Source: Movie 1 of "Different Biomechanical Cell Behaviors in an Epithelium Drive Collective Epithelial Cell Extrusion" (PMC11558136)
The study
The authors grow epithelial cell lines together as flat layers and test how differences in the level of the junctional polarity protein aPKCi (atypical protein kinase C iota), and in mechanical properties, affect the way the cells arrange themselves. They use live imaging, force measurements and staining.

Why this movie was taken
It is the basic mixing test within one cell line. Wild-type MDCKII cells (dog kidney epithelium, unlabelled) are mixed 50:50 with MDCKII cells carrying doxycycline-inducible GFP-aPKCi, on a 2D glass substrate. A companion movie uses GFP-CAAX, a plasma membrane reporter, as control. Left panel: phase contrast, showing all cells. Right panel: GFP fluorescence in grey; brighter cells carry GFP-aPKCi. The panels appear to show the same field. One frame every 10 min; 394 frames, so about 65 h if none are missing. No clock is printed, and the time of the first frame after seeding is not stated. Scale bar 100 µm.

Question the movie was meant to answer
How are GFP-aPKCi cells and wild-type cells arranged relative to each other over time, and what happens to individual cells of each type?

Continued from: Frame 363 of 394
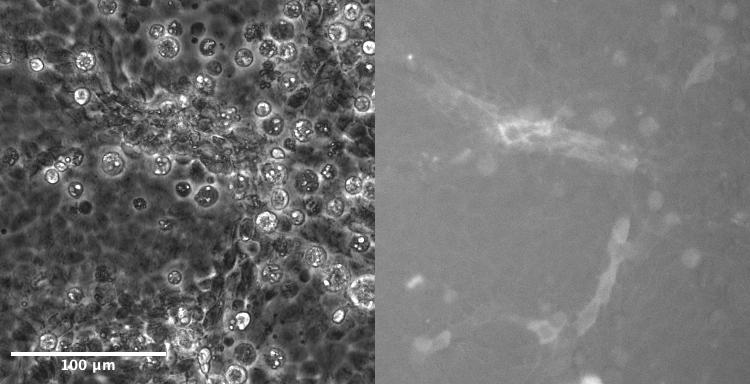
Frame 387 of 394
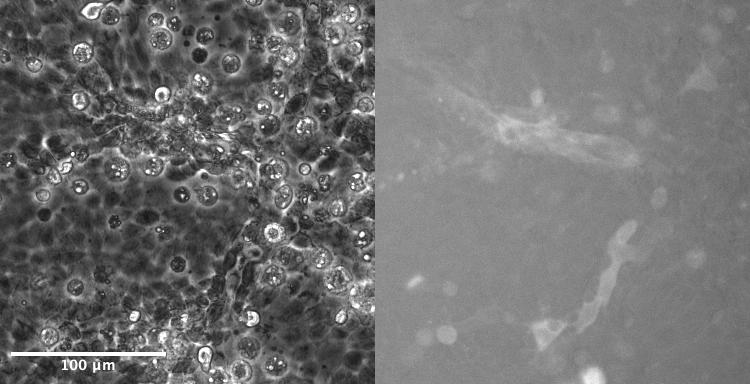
The GFP-aPKCi groups are still losing cells at their margins while their cores hold together. In the last 20 min or so, a refractile sphere with matching GFP appears on the upper heap's edge. A carrier squeezed out there would fit. Mitotic rounding is less likely, because the cells seen dividing in this sheet turn dark rather than refractile, but drift cannot be excluded. To the lower left, a tapered carrier rounds gradually over about 4 h into a smooth GFP body at roughly constant area, more like slow loss of anchorage than abrupt blebbing. The refractile cluster below the heap's outer end first carries one bright GFP punctum, then a short row of fainter ones, supporting the suspected fragmentation.

The lower strand deepens its waists but stays joined. The detached carrier beyond it becomes sharply triangular, and another outlying carrier also spreads into points, so some singles remain attached.

The heap's small GFP loops persist through most of the interval, then soften late, probably with focus. Its borders stay scalloped and bright streaks appear at its inner end, consistent with continuing tension or crowding. The adjoining cobblestones remain closed, and at least one of their cells divides.

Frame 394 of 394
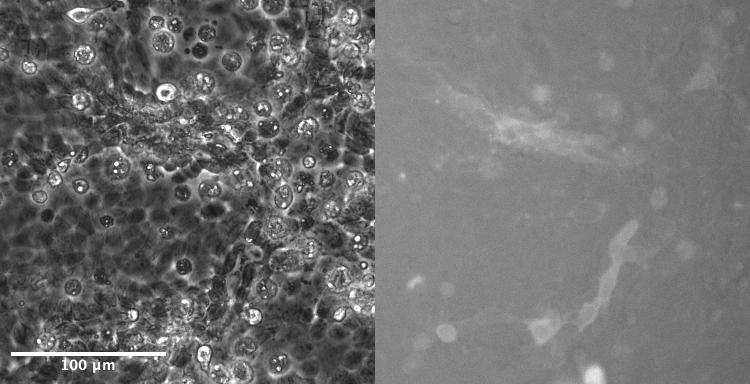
The mixed sheet ends as a closed layer of mostly unlabelled cells, with GFP-aPKCi cells held in a condensed heap, a joined cord and a few outlying singles. Over this last 70 min, a low-GFP refractile sphere beside the cord's upper tip loses its halo within about 10 min and stays as a granular remnant, consistent with sudden membrane failure in a corpse. The GFP-positive sphere at the heap's edge has now stayed round for about 80 min and grown larger without dividing. Cells dividing in this sheet split within about 20 to 30 min of rounding, so extrusion or death is more likely than mitosis, though drift remains possible.

The cord barely changes. The triangular carrier beyond it blunts, so its points were not fixed. In the cobblestones one cell divides, its two dark daughters parting across a bright line, and late on another darkens between bright edges, perhaps rounding up to divide too. Wild-type areas are thus still adding cells at the end.

Across about 65 h, carriers clump locally rather than sort completely, and both types lose cells. Contractility, adhesion and crowding remain possible causes; attributing this to aPKCi requires the GFP-CAAX comparison.

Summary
MDCKII cells hold a closed sheet through adhesive, contractile junctions, reshaping, dividing and shedding members without opening gaps. At the start, GFP-aPKCi carriers are scattered as singles, short chains and small clusters among unlabelled cells of uneven density. By about 5 h, one unlabelled region has become compact cobblestone, and rounded cells, many probably extruded or dying, are accumulating above the layer. The cobblestones keep dividing: cells round up dark and split across a brief bright line from the first hours to the last, roughly 30 clear cases in one patch, so crowding is renewed throughout. In other epithelia, crowding drives extrusion [PMC4337653]. Between about 18 and 28 h, cobblestone areas expand while carriers shorten, bend and stretch into two groups: an upper chain and a lower strand along a seam between unlabelled areas. The upper chain's bright core shortens from about 120 µm near 14 h to about 70 µm by 33 h, then lengthens again to roughly 110 µm as a streaked heap with narrowed cells fanning outward. Its summed GFP rises several-fold meanwhile, so GFP-aPKCi probably accumulates as the cells pack. The lower group forms a joined cord that beads and smooths again between about 44 and 52 h. Both groups persist to about 65 h. Carrier contractility, altered adhesion or squeezing by dividing neighbours could each drive this; in other epithelia, junctional aPKC restrains ROCK [PMC7954791]. Cell loss continues throughout, probably of both types, yet the cobblestones stay closed.

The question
The movie answers the question partly. Visible GFP-aPKCi cells go from a scattered arrangement (frame 1) to a stretched chain and separate lower groups (145), then a heap and cord (249, 316) that persist (394). This is local clumping: carriers still border unlabelled cells, and some remain single. Individual carriers elongate, bunch, round up or fragment (frames 124, 145, 200, 387); unlabelled cells mostly divide and pack into cobblestones (40, 51, 270, 390), though some bleb and round up (5, 14, 95). Preferential loss is not established, because corpses drift, one dying cell with no earlier GFP flashed in the GFP channel (95), and weak carriers may look wild-type. In the companion GFP-CAAX movie, which covers only about 10 h, labelled cells keep polygonal shapes in small groups and no more than one or two refractile cells are present at a time, against about 15 here by 10 h. That fits an effect of GFP-aPKCi, but the two sheets may differ in density, age or health, and one field each cannot settle it.

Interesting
1. The cord beads, smooths and deepens its waists again without breaking (about frames 278–330). Tension at carrier borders may fluctuate while adhesion holds. The shape change is fairly certain, the cause is not. Image E-cadherin and myosin, cut borders by laser, and inhibit ROCK.

2. Some refractile cells on the sheet turn angular or extend a protrusion, then round again (about 224–278). Shed or weakly attached cells may survive for hours. I am moderately sure they are alive. Add live caspase and membrane-integrity dyes, and test whether collected floating cells can reattach.

3. Carriers condense along the belts between areas of unlabelled cells that go on dividing (about 54–168). Proliferating wild-type areas may squeeze carriers together without any contraction by the carriers. That these areas divide is fairly certain; the squeezing is a guess. Block division with mitomycin C and ask whether the strands still form, and mark wild-type nuclei independently, because the faint polygonal outlines in the GFP channel trace almost every unlabelled cell and cannot tell weak carriers from background.

